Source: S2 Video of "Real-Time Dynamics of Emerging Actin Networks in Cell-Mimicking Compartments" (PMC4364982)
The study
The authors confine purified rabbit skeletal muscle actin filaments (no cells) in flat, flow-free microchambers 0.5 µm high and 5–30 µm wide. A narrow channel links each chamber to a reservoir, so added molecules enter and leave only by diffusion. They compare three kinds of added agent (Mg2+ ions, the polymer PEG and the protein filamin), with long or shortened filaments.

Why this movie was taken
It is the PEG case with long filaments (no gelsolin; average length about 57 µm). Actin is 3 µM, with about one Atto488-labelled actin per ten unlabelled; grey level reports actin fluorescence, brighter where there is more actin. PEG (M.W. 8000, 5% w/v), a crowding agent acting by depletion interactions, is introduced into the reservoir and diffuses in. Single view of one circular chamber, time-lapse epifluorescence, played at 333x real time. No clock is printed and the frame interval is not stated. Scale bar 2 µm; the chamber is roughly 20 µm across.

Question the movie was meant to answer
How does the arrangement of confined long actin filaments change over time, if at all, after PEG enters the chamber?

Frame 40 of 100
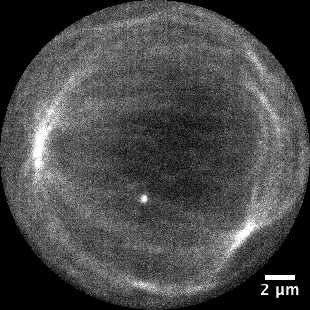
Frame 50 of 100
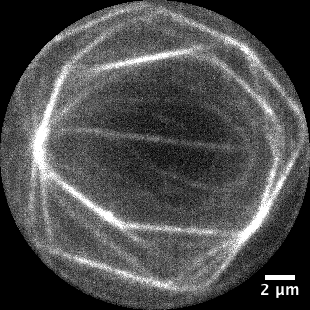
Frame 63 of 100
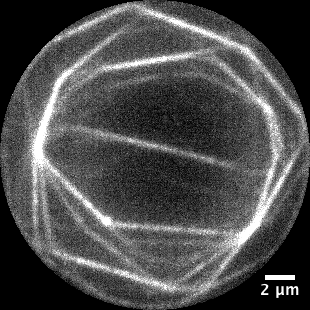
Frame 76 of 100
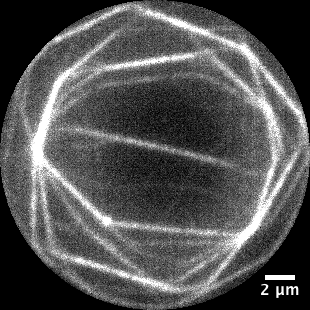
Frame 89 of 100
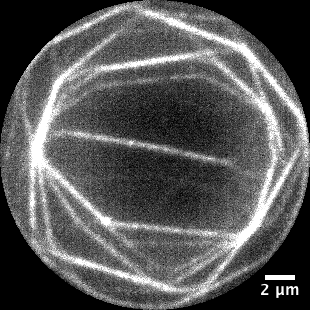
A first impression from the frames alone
Arrest may come from sticking to the floor or ceiling, not only from entanglement. The frames show the aggregate slowing sharply from frame 40, before sharp bundles exist. Later, an 11 µm central strand holds nearly the same line although both visible ends fade before reaching a bundle. Depletion attraction is known to act between particles and flat walls as well as between particles. In a 0.5 µm deep chamber every filament lies close to a floor or ceiling. I infer that PEG may press filaments and the aggregate onto these surfaces, which would sharpen images by stopping fluctuations and would freeze the polygon. The notes credit long contacts and entanglement for the trapped network and consider a surface only for the aggregate.

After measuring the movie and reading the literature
Surface sticking is not needed for actin arrest
In one thin chamber, crowding polymer froze long actin filaments into a polygon; networks made without the polymer also stopped (2 of 2 movies), so sticking to floor or ceiling is not needed for arrest, although filament height was never measured and surfaces may still help.

The idea was that PEG presses actin onto the floor or ceiling of a 0.5 um deep chamber and that this, as well as filament contact, freezes the polygon. The decisive test, bundle height, cannot be made from these movies. What follows is indirect.

The two facts behind the idea are largely real, each in one example. One bright aggregate that crossed the chamber between frames (median step 144 px) moves only 6-27 px per frame from frame 40, when fine-structure contrast has barely risen (8.3, against 13.1 at frame 46). One central strand is very still: its midpoint varies by 0.29 px after removing drift. Its ends are probably not free: averaging shows a faint continuation, and in the disassembly movie of the same chamber it joins pole and ring. Filaments averaging 57 um cannot fit in an 11 um strand (inference).

Four observations argue against pinning as the main cause. First, the dot is not fixed at frames 40-45; it wobbles, then joins a new bundle. Second, after PEG removal begins it leaves and roams in steps up to 136 px while the polygon barely changes, r 0.97-0.98. Third, networks made without PEG, one Mg and one filamin, are still to within about a pixel. Fourth, in one PEG short-filament chamber a thin bundle held at one end swings over 2.2 um and a small rod turns.

Several results point the other way. The dot slows before any sharp bundle touches it, and its brightness steps up at once. The PEG strand is quieter than all six non-PEG strands measured, although contrast and sampling differ. In the same short-filament chamber another thin bundle stays put, two thick bundles shift under 1 px, and the only interior bundle in S8 stays in place as it grows. Bright patches line the side wall and fade as PEG leaves; Fig 3 shows none with Mg or filamin. These could mean wall depletion or jamming of thick bundles. The long-filament chamber has no rim excess. PEG may already have been falling in both washout movies.

The paper explains networks by filaments shared between links and notes that shared filaments fluctuate less; walls were coated to reduce contact. That account suffices for the arrest (about 70%, inferred). Pinning as main cause is about 10%; a secondary surface contribution, about 40%, stays open. Shown: surface depletion is not needed for arrest in the 2 of 2 non-PEG networks. Untested: whether it adds to arrest in the one PEG network.

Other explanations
A. Depletion pinning to floor or ceiling as the MAIN cause, about 10%. For: dot timing and brightness step; PEG strand stillest; static S8 and S11 bundles. Against: 2 of 2 non-PEG networks stop; strand joined at both ends; 1 swinging bundle and 1 turning rod in PEG; dot keeps moving 0.4-1.8 um per frame; PLL-g-PEG coated walls.
B. Surface contact CONTRIBUTES in PEG (friction, nucleation, side-wall binding), about 40%, not exclusive of the main explanation. For: the 1 interior S8 bundle stays near one place while growing (tracked centroid about x 120-138, y 186-192 over frames 13-97, early part unreliable); 2 thick S11 bundles shift under 1 px over 15 frames; S11 rim band 94 against interior 76, becoming 63 against 82 after PEG leaves; no such rim in the Mg and filamin panels of Fig 3. Against: thick bundles may be jammed in 0.5 um; long-filament movie has no rim excess (123 against 124); S8 rim is modest (74 against 60).
C. Sharpening only from stopped fluctuation, about 5%. Exposures 20-50 ms, lines already visible in frame 1, saturated pixels rise 0.6% to 5.4%: actin gathers into lines.
D. Viscosity, changed frame interval or duplicates, about 3%: the dot roams beside a frozen network; network correlation does not jump at frame 40; no duplicates.

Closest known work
Nearest opened: PMC4364982 (source): same chamber; explains networks by shared filaments, no wall depletion in what I read.
PMC2443286 (opened, selected passages): PEG and methylcellulose bundle F-actin, and PEG depletion gives effective filament-filament cross-links; bulk rheology, no thin chamber, no wall role in those passages.
PMC11009352 (not opened, opening only): kinetic trapping of actin in VASP droplets; different chemistry.
PMC7077214 (not opened, opening only): simulated semiflexible chains on planar walls; no actin network.
Seven title/abstract searches found no paper on wall depletion arresting a PEG-actin network; wall depletion itself is established knowledge, from memory. Left as new: only the uncommented dot slowing and release (1 dot) and PEG rim patches (2 chambers), neither with a tested cause.

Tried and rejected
Duplicates (none). Interval change at frame 40 (no correlation jump). Free-ended strand. Automatic orientation of the small S11 rod mixed in neighbours; only by-eye turning is used. Automatic tracking of the early S8 rod was unstable and touched the window edge. Absolute thermal amplitude not calculated: bundle size and tension unknown. S7, S9, S10 and other cluster movies not opened (limit of 5); Mg and filamin rims judged from Fig 3 only. No noise-matched comparison of PEG and non-PEG strands was made.

